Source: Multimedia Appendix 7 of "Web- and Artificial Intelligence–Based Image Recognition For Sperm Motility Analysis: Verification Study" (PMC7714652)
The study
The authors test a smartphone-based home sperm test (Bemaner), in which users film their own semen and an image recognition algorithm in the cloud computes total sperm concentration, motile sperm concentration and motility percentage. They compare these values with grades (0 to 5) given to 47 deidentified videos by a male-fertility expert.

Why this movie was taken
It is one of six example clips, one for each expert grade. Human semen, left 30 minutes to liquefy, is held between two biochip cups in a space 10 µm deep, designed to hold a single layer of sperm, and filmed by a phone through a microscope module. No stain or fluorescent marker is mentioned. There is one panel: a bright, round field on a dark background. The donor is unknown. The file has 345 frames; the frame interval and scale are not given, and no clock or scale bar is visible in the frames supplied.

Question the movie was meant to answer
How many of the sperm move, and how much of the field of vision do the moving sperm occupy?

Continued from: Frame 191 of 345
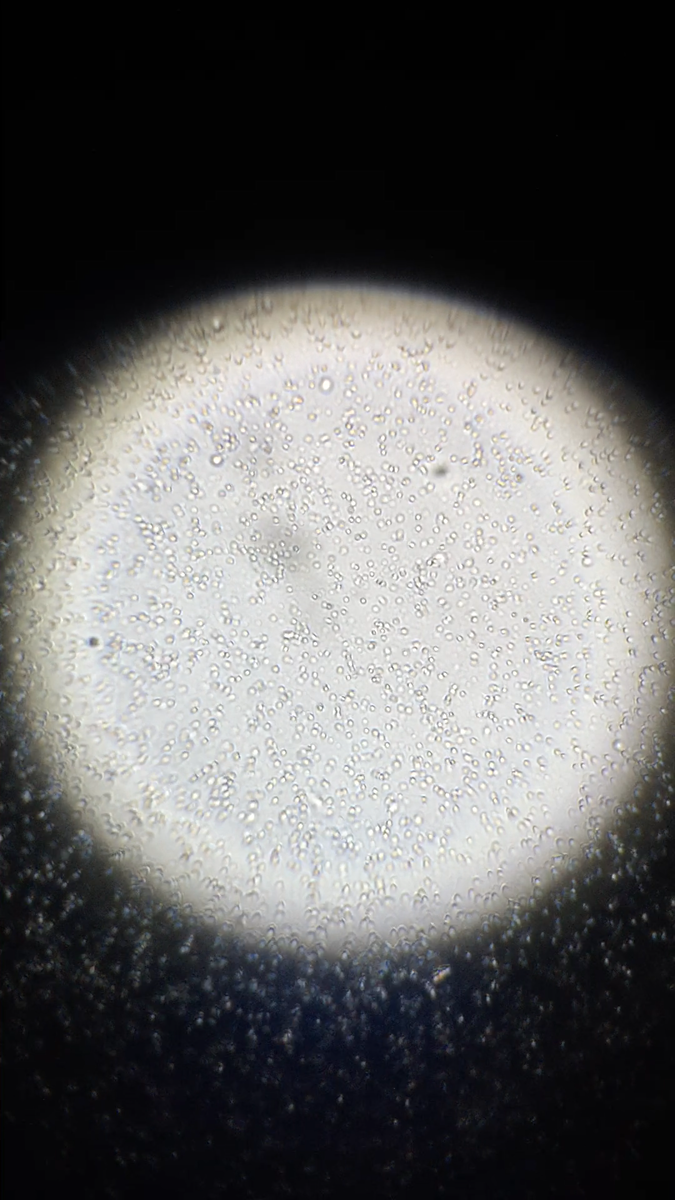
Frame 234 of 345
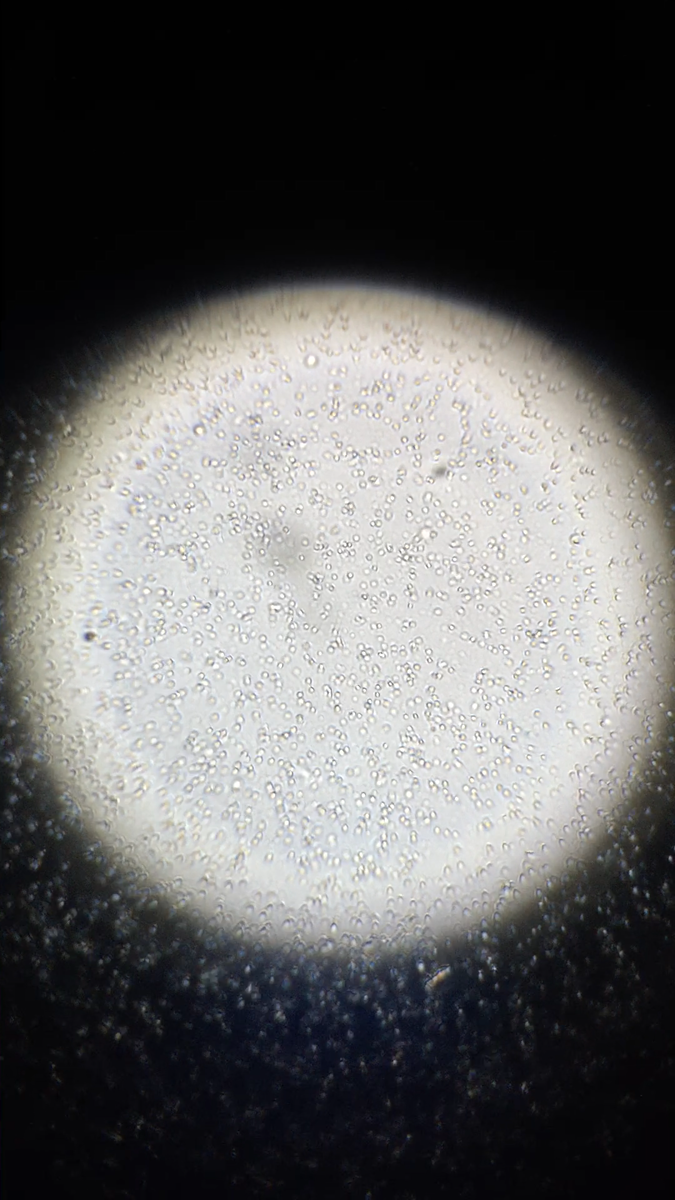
Flagellar swimming continues among sperm that are mostly being carried. The tailless cells or droplets, including an elongated pale body, move about four head lengths in even increments, while the particle dragging near the edge moves just under one. Viewed in the moving frame of the fluid, many single heads and a short chain keep their positions for nearly thirty frames, while others travel past them. This narrows what I called reshuffling: it is mainly a minority of cells moving through a passive crowd, with turning heads and flicker adding noise.

A loose crowd of heads drifts with the fluid while its members appear to rearrange, so it is probably not a fixed agglutinate. Depth differences in the flow could make heads lag, but they could not send one upstream, and about one in fifty of the heads I can follow makes net headway against the current. At 30 frames per second (still a guess), these swim at roughly 25 µm per second through the fluid, plausible for active sperm. With no sign that they are slowing, ATP supply probably remains adequate, but the motile fraction stays uncounted.

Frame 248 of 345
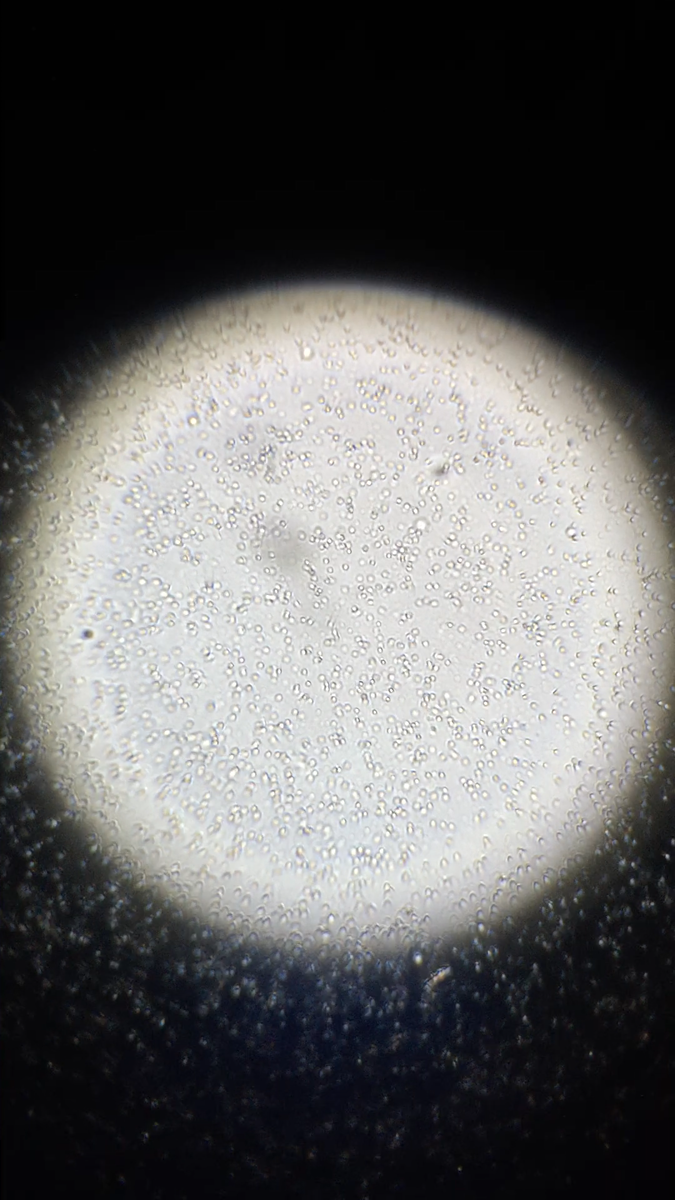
Some sperm keep swimming through the same slow current, and most of those I can follow head against it. The tailless cells or droplets advance together by only a little over one head length over these 14 frames, while the dark particle near the field edge covers roughly a third of that and the other dark spot stays put. Around these flow markers most heads are carried in place, and a minority pass between them under flagellar propulsion.

In other work, human sperm in shear near walls turn upstream, a response called rheotaxis (PMC4031982), and the turn needs no change in flagellar beat or calcium, so it seems to be a passive effect of flow on the tail (PMC4804285). The swimmers here are scattered singly rather than moving in a stream, but their shared heading fits that mechanism. The heads near the rim look stretched, but their tilt follows the curve of the lit field, so lens distortion, not rheotactic alignment, probably explains that. With no clear slowing, ATP depletion has not obviously stopped the population, but its motile fraction remains unmeasured.

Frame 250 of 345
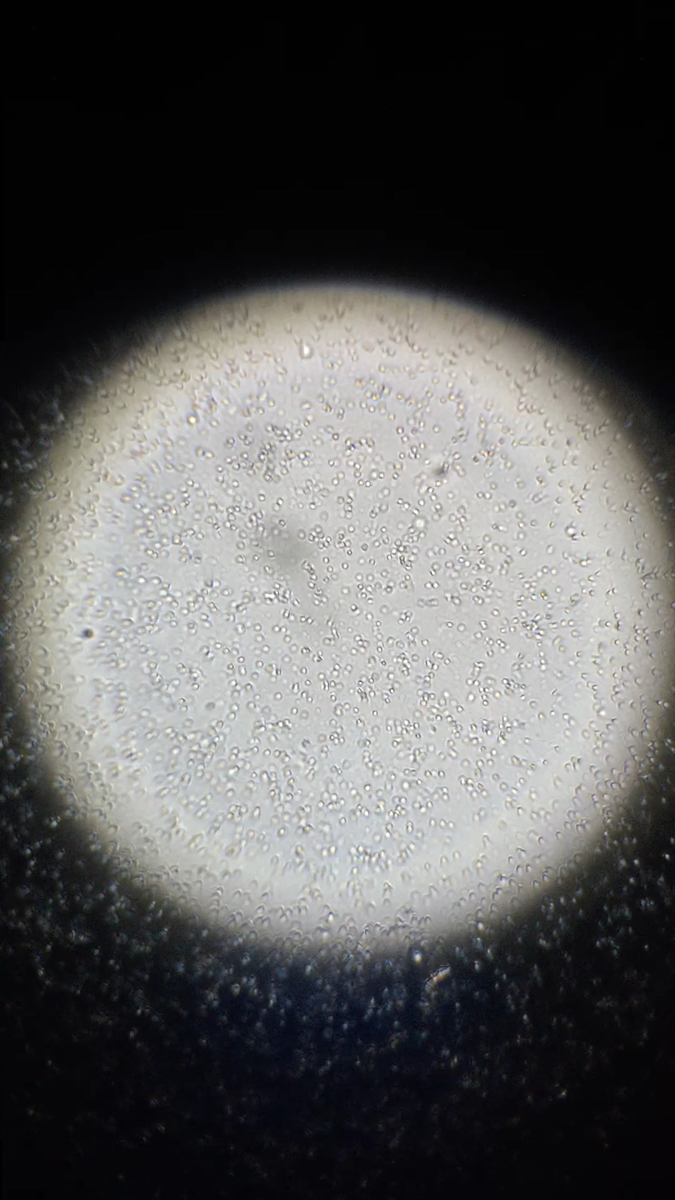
The sperm population barely changes over these two steps, and no cell can be shown to swim clear of its neighbours. The tailless cells or droplets shift by only a small fraction of a head length, as the slow current predicts. Most single heads, pairs and short chains around them, and a tight group of heads toward the field edge, can still be matched. The whole field dims slightly, so softer head outlines are not evidence of rolling or beating.

This fits the view that the reshuffling seen over longer intervals builds up from small displacements. At 30 frames per second (still a guess), a progressive sperm swimming at 25 to 50 µm per second would gain about 2 to 3 µm in two frames, roughly half a head length and easily lost in this crowd. The match therefore argues against widespread very fast swimming at that rate, but cannot separate moderate swimmers from immotile cells, so the motile fraction stays open.

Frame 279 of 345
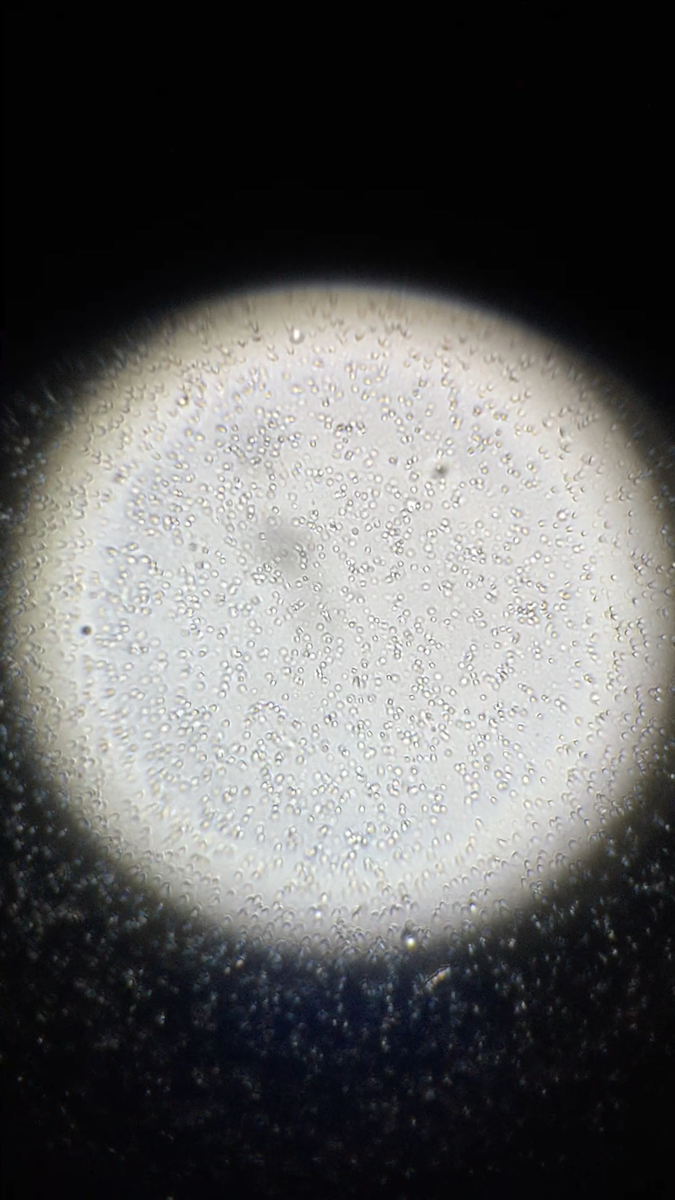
The sperm population is a mixture, with some cells swimming and most simply carried. The tailless cells or droplets advance nearly three head lengths together in small, even steps, while the particle dragging near the field edge moves about a fifth as far. The current neither surges nor stops, but it is now almost a fifth slower than at the start.

Between these flow markers a minority of heads travel on their own, mostly against the current, as beating flagella would drive them. Most of the rest, including one loose arc of heads inside the lit rim, keep their shape and move roughly with the fluid. These cells are probably immotile, or beating without making headway.

The tight group toward the field edge keeps a recognisable core while other heads come to lie against it, so it looks more crowded than before. Its core may be agglutinated cells, with swimmers or slower drifters running into them. No other large clump appears, and no clear slowing points to failing ATP supply, but crowding still prevents a motile count.

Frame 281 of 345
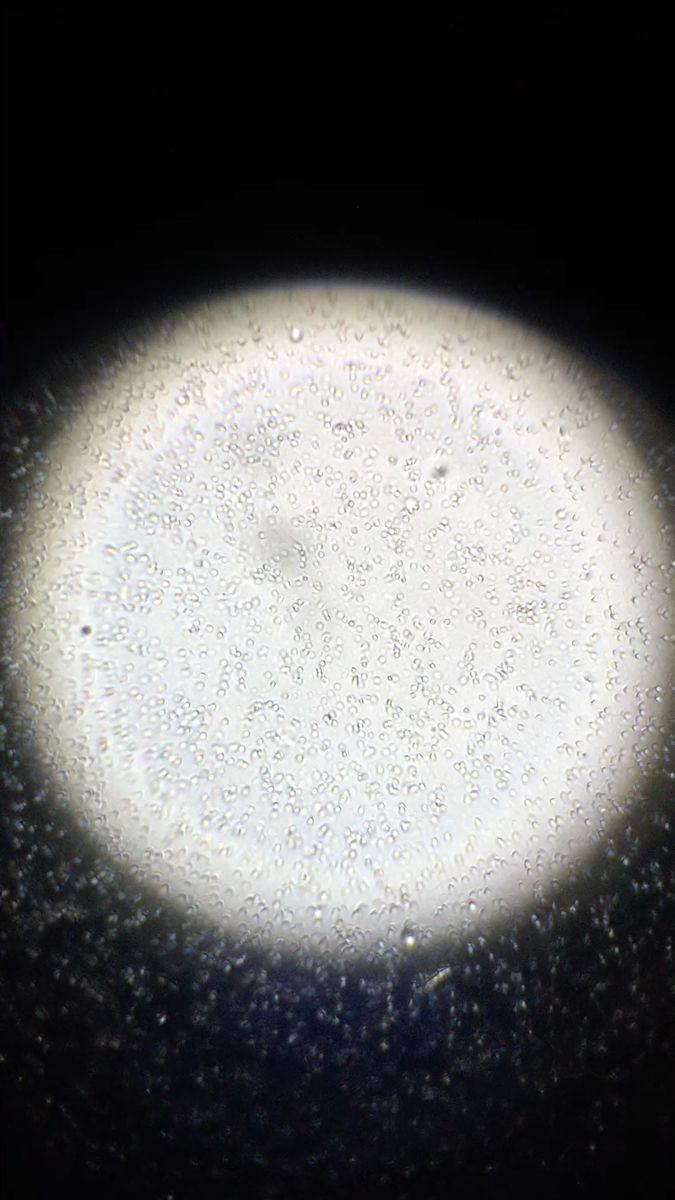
The sperm population barely changes over these two steps, and no cell can be shown to swim clear of its neighbours. The large tailless cells or droplets stay put to within a small fraction of a head length, as the slow current predicts. Most single heads and pairs, and the tight group of heads toward the field edge, can be matched throughout. The heads look paler with thinner outlines, but the whole field brightens together, so this is camera exposure rather than rolling or beating cells.

A beating flagellum also swings its own head from side to side. In other work on human sperm, this sway spans a few micrometres at roughly 10 to 20 beats per second, so it could shift a head by up to about half its length between frames. No such wobble stands out from the flicker here, but this image quality could hide it. Slow swimmers, cells beating in place and dead cells therefore remain indistinguishable, and the motile fraction stays open.

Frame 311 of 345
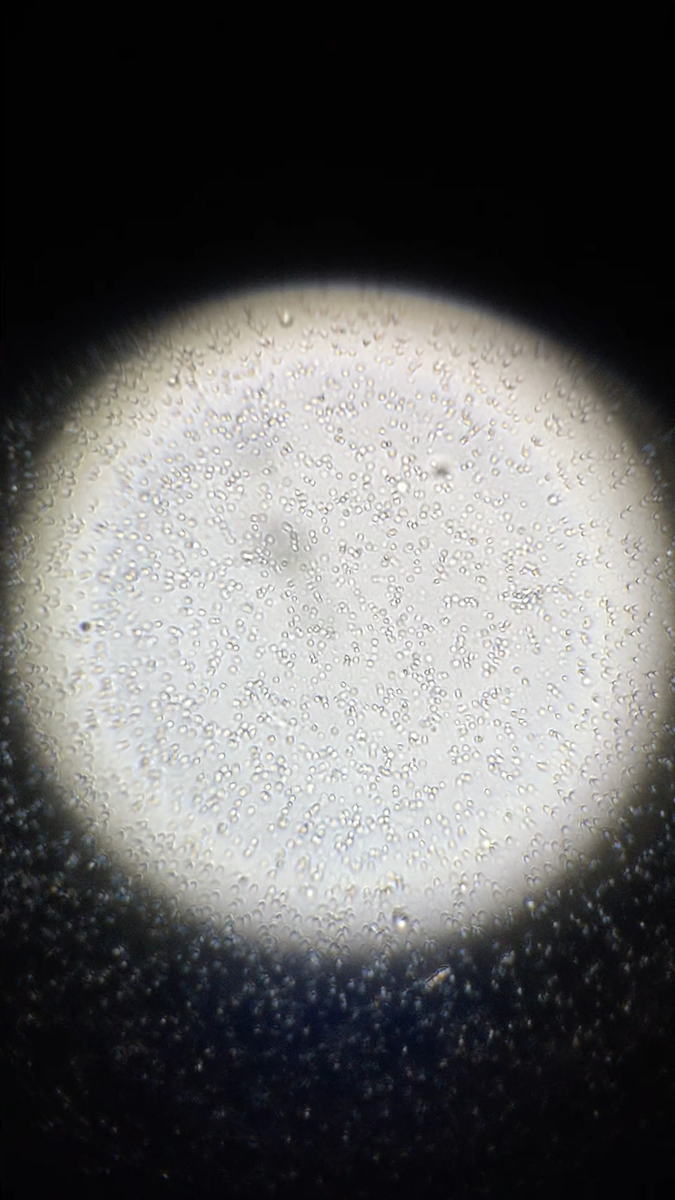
Some sperm still swim within the slow current. The large tailless cells or droplets advance together by just under three head lengths in small, even steps, while the particle dragging near the field edge covers only about a fifth of that. Over five frames the flow carries a body less than half a head length. Most heads keep company with it, but the swimmers gain nearly a whole head length on their neighbours in that time, mostly heading upstream.

Beyond the lit edge, cells appear as points of scattered light whose pattern also changes over each such stretch. Swimming probably contributes, but flattened heads that roll or turn can glint on and off without travelling, so this margin is weak evidence for displacement.

The tight group toward the opposite edge keeps pace with the fluid and stretches into a band as heads lie along its sides. The same core heads can be recognised throughout, so the band is not the core falling apart. Held-together immotile cells with others attaching or passing would look like this. The swimmers show no clear slowing, but the motile fraction remains uncounted.

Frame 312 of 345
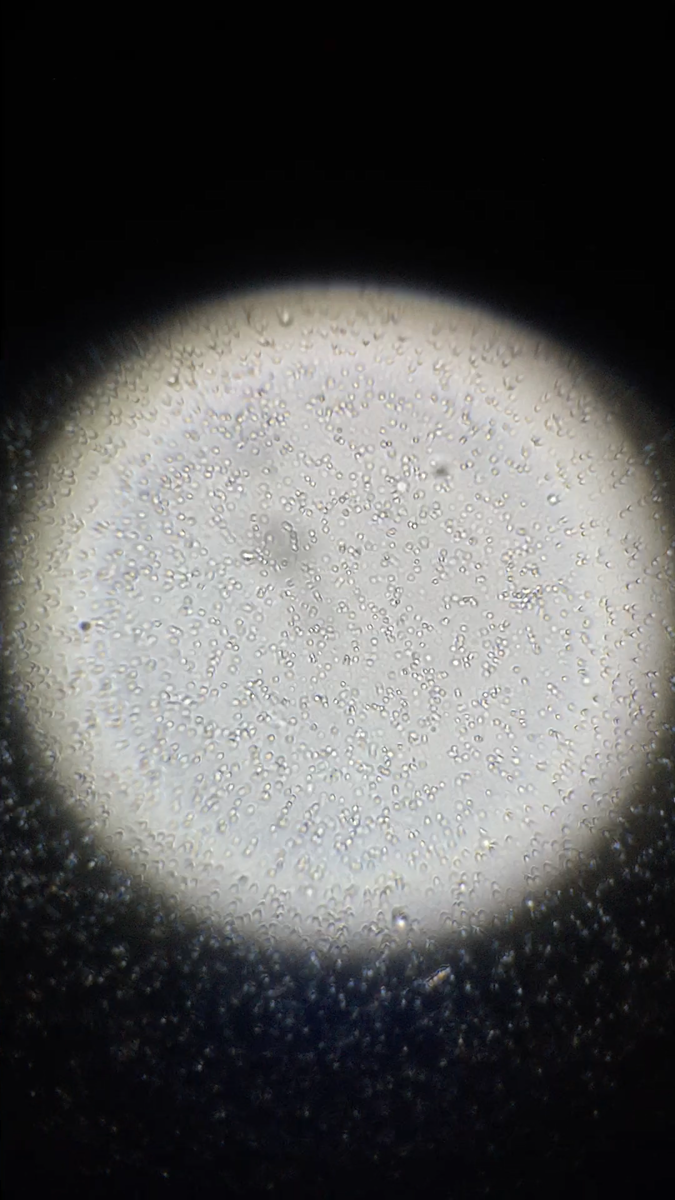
The sperm population barely changes over this single step, and no cell can be shown to swim clear of its neighbours. The large tailless cells or droplets shift by no more than a small fraction of a head length, as the slow current predicts. Most single heads and pairs, the short chains of three or four heads and the tight group toward the field edge can still be matched. The whole field dims together, so the greyer, softer heads reflect exposure rather than rolling or beating.

If neighbours really separate by about one head length in five frames, as the reshuffling suggested, each sperm would gain only about a fifth of a head length here, too little to see. Steady flagellar propulsion therefore remains compatible with this near-stillness, but so does immotility in any given cell. The intact chains do not show that their members are stuck together, and the motile fraction stays open.

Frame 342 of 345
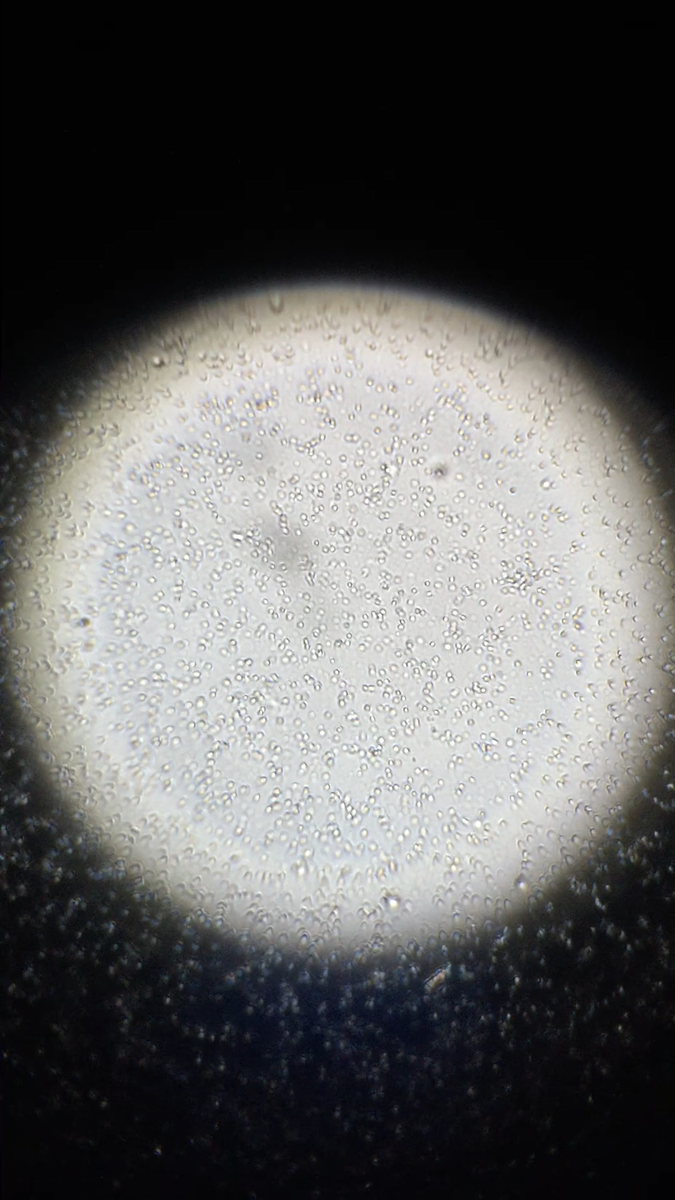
Some sperm remain motile to this late point, inside a current that has slowed by about a fifth since the start but never stopped. The tailless cells or droplets advance together by two to three head lengths in even steps, while the particle dragging near the field edge covers about a quarter of that. Most heads around them are carried, but a minority move independently, and about one in forty of those that can be followed makes net headway against the current, so flagellar beating is the only good explanation for them.

The tight group toward the opposite edge travels with the fluid and changes from a band into a rounder crowd. Its core, a few heads just below it and a short row of three nearby keep their arrangement, while heads around the outside come and go. The core is therefore best read as passive cells held together by mucus, debris or head contacts, with mobile cells passing its margin, though a chance crowd would look similar.

The swimmers are spread across the field and show no clear slowing, but their fraction remains uncounted.

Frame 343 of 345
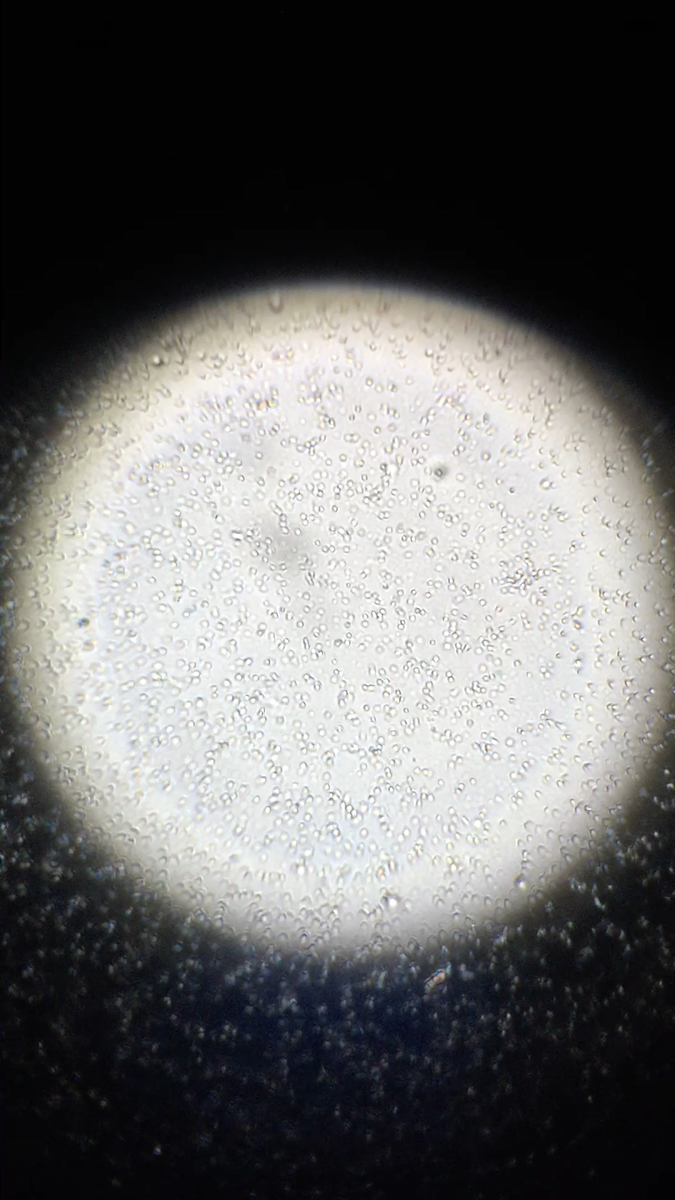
The sperm population barely changes over this single step, and no cell can be shown to swim clear of its neighbours. Most single heads, pairs and short chains can still be matched, and the particle dragging near the field edge and a bright rod-like body among the heads stay where they were. The whole field brightens together, so the thinner, paler head outlines reflect camera exposure rather than rolling or beating.

This near-stillness fits slow, steady flagellar propulsion that becomes visible only over several frames, but it fits immotile cells just as well. The case for swimming rests on individual heads followed against the drift over a dozen frames or more. It applies to a minority of cells, and heads that cannot be followed could belong to either class, so the motile fraction stays uncounted.

